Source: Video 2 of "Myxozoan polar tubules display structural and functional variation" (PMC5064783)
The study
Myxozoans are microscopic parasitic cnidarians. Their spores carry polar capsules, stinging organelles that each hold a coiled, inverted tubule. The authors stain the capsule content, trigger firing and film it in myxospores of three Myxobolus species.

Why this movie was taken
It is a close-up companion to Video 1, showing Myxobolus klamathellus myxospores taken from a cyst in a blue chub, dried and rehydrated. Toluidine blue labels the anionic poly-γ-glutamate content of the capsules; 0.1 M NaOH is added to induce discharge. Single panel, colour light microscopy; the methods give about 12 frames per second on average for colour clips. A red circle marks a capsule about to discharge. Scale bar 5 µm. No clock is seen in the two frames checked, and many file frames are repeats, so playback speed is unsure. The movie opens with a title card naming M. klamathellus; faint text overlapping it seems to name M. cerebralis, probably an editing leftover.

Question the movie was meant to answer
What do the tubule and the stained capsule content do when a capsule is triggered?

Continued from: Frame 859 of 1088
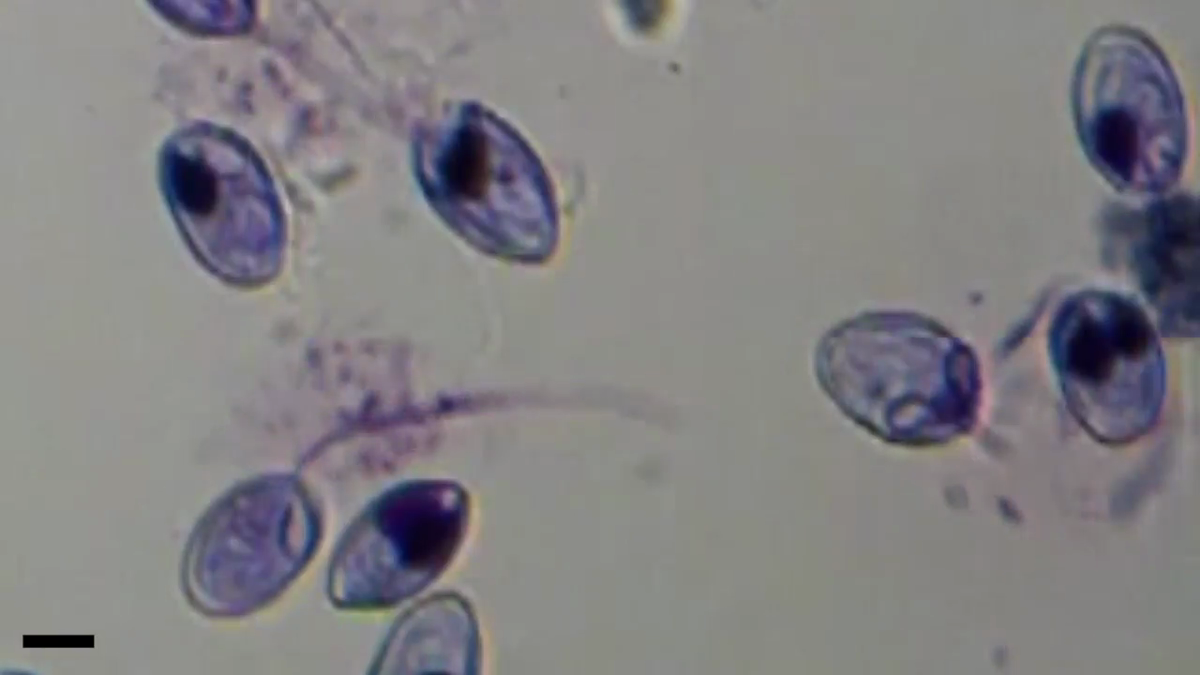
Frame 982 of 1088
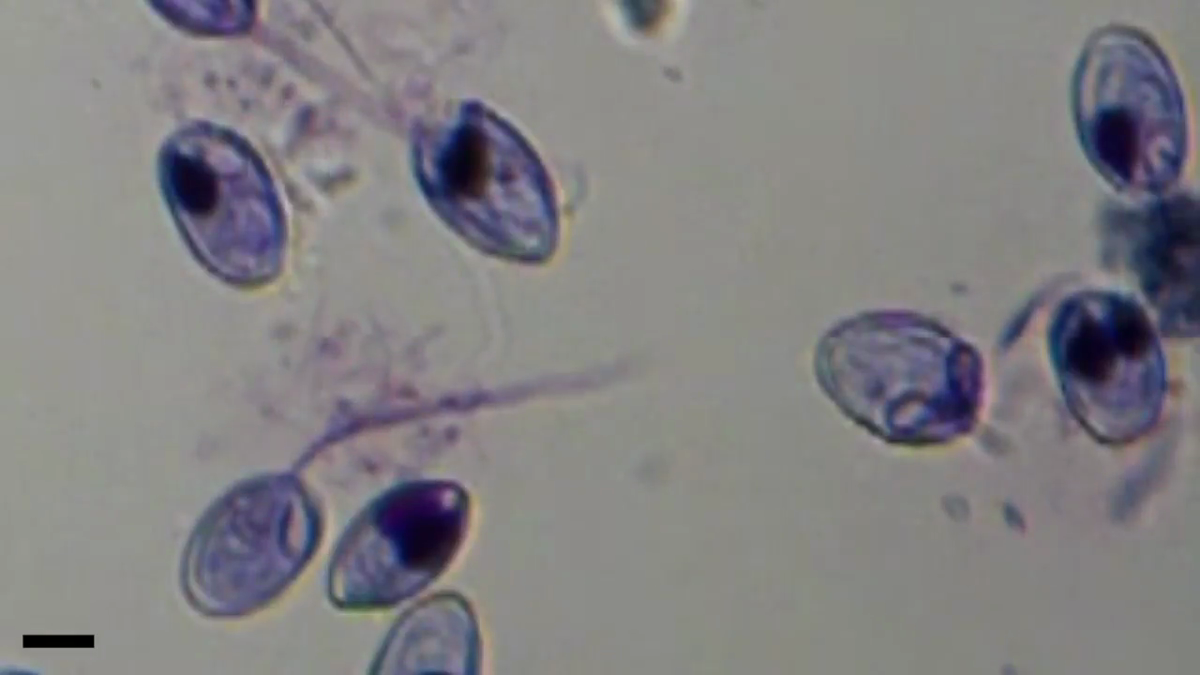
The spent tubule finishes relaxing while the released poly-γ-glutamate dissolves around it. Its shaft first dips toward the primed neighbour, then swings back about its base and straightens. Its visible length changes little at first, then falls from about 29 to 26–27 µm, mostly during that return swing. With the capsule empty, slight residual recoil or fluid drag is likely, though tilt could contribute. The tip ends better defined, so the loss is not simply blur.

The dip leaves the farthest stained bead standing off the shaft, and the returning shaft meets it again. I earlier read the persistent beads as polymer held in the wall or marking leak sites; this one, at least, is a loosely attached outside clump. The larger clumps draw into short strands, then shrink to sparse granules as the haze thins, while the shaft stays stained.

The pale thread's remaining visible stretch, near the upper spore, keeps its place and its two parallel edges. A hollow, polymer-depleted tubule would look like this, but so would a thin filament out of focus. The adjacent spore stays primed.

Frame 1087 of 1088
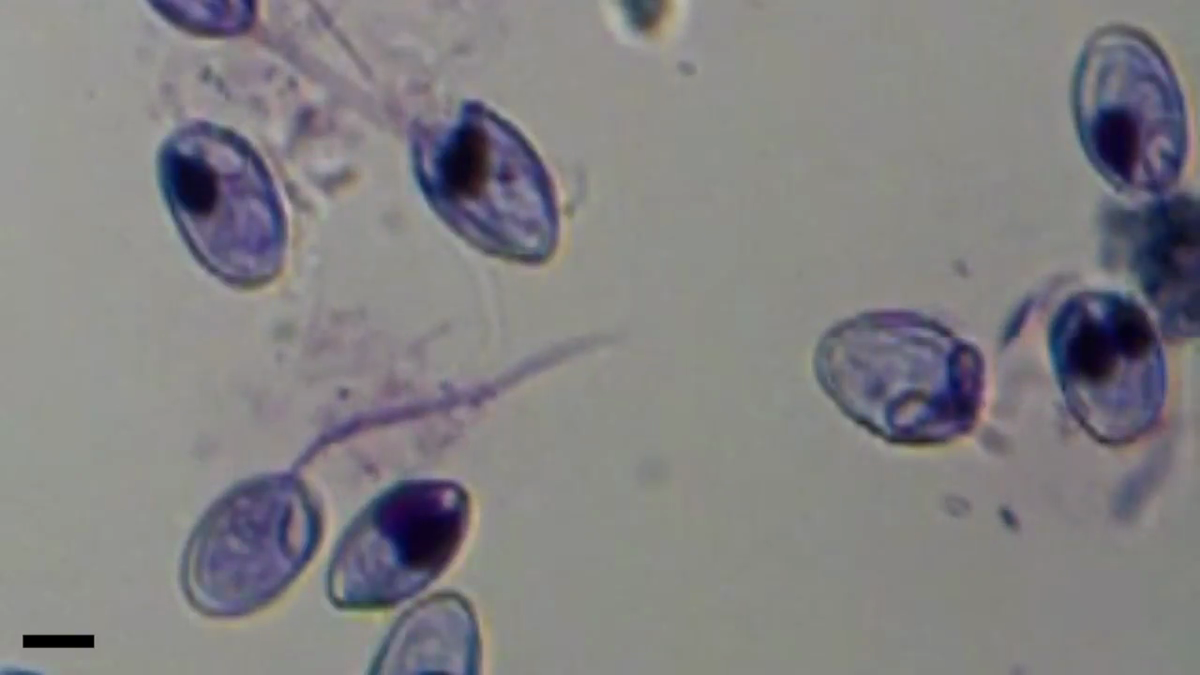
The spent tubule is now limp rather than recoiling: its distal half swings away from the primed neighbour and bends into a gentle curve, while the proximal half stays almost still. Visible length changes by only about 1 µm, ending near 25–26 µm. The empty capsule offers no drive, so drag from fluid movement or a last release of wall strain is likely.

The bend lies roughly 13–14 µm from the apex, close to the earlier kink and the stained beads. I read that kink as leaving no lasting damage, but bending there again makes a persistent weak spot possible; the old pale thread ending nearby could instead be restraining the shaft.

The released poly-γ-glutamate thins further, its clumps giving way to haze and a few compact granules, while the shaft keeps its stain. The adjacent spore and the two-lobed pair remain loaded to the end, so neither alkali exposure nor this neighbour's discharge was sufficient to fire them within the clip.

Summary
A polar capsule is a single-use, stiff-walled organelle that stores a coiled, inverted tubule with poly-γ-glutamate. In other cnidarians this polymer builds osmotic pressure for discharge. The marked capsule stays primed through frame 148 and fires by frame 271. The quarter-speed replay (from frame 472) shows the same event: primed at 562, fired by 655.

The tubule everts to about 67 µm within roughly two original exposures, while the capsule still holds a little over half of its stain; the rest leaves afterwards. Stained tufts appear along the proximal shaft (658), with roughly a third of the stain still in the capsule. They then become a cloud and granules as visible length falls to about 49 µm (679) and 37 µm (703). By about the middle of 703–832 the capsule is empty. The tubule reaches about 31 µm by 832 and about 26 µm at the end (1087), while released polymer breaks up and thins. Falling pressure and elastic recoil probably drive the shortening. The spore keeps its shape, and its loaded neighbours never fire. Real durations are uncertain.

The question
The movie answers partly. It clearly shows the gross sequence: the tubule everts, stained content leaves the capsule, stain lines the tubule, and stained material appears outside while the tubule shortens (148–271; in replay 562–703, then emptying by 832). Release appears along the proximal shaft, with no cloud at the tip, and begins well before the capsule is empty (658). The authors' caption to the companion Video 1 likewise places injection in the proximal half for this species.

The eversion itself falls between exposures, and wall pores are not resolved, so the exit route is inferred. Leakage at the tubule's base is also possible. Only one discharge is seen, shown twice, in dried spores under alkali, so natural firing may differ.

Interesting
1. The tubule shortens to about 40% of its maximum visible length (655–1087). Its wall may be elastic and could pull an anchored spore toward its host. Shortening is fairly certain, because the outer tufts moved inward too (679), though tilt may add to it. Companion Video 3 supports pulling: a spore whose tubule tip is marked as anchored beside another spore is dragged about 17 µm as its tubule shortens. Whether this happens on an annelid is not shown; discharge into annelid tissue, imaged in three dimensions, would test it.

2. Polymer emerges at several points along the proximal shaft, not visibly at the tip (658–703). The wall may have pores, or alkali may weaken it. Lateral release is likely, its cause uncertain. Two comparisons favour built-in structure: *Ceratonova shasta* capsules fired with the same 0.1 M NaOH released no dye from tubules without openings, while some *Myxobolus* tubules are described as open or porous (PMC5566210); and in *M. shantungensis* (Video 4) release is reported from the distal half. Electron microscopy and a milder trigger would test this here.

3. Capsules sharing one medium differ in when they fire: the marked spore's pale partner probably fired earlier, haze from other spores was already dispersing as the clip began, and the adjacent spore stays loaded beside the released content (1087). In companion Video 1, too, spores in one field fire at different times. Thresholds may be set by each capsule's plug, or alkali may reach capsules unevenly. The staggered firing is clear, its cause unknown. Graded NaOH, with a pH dye and long recordings, would test it.

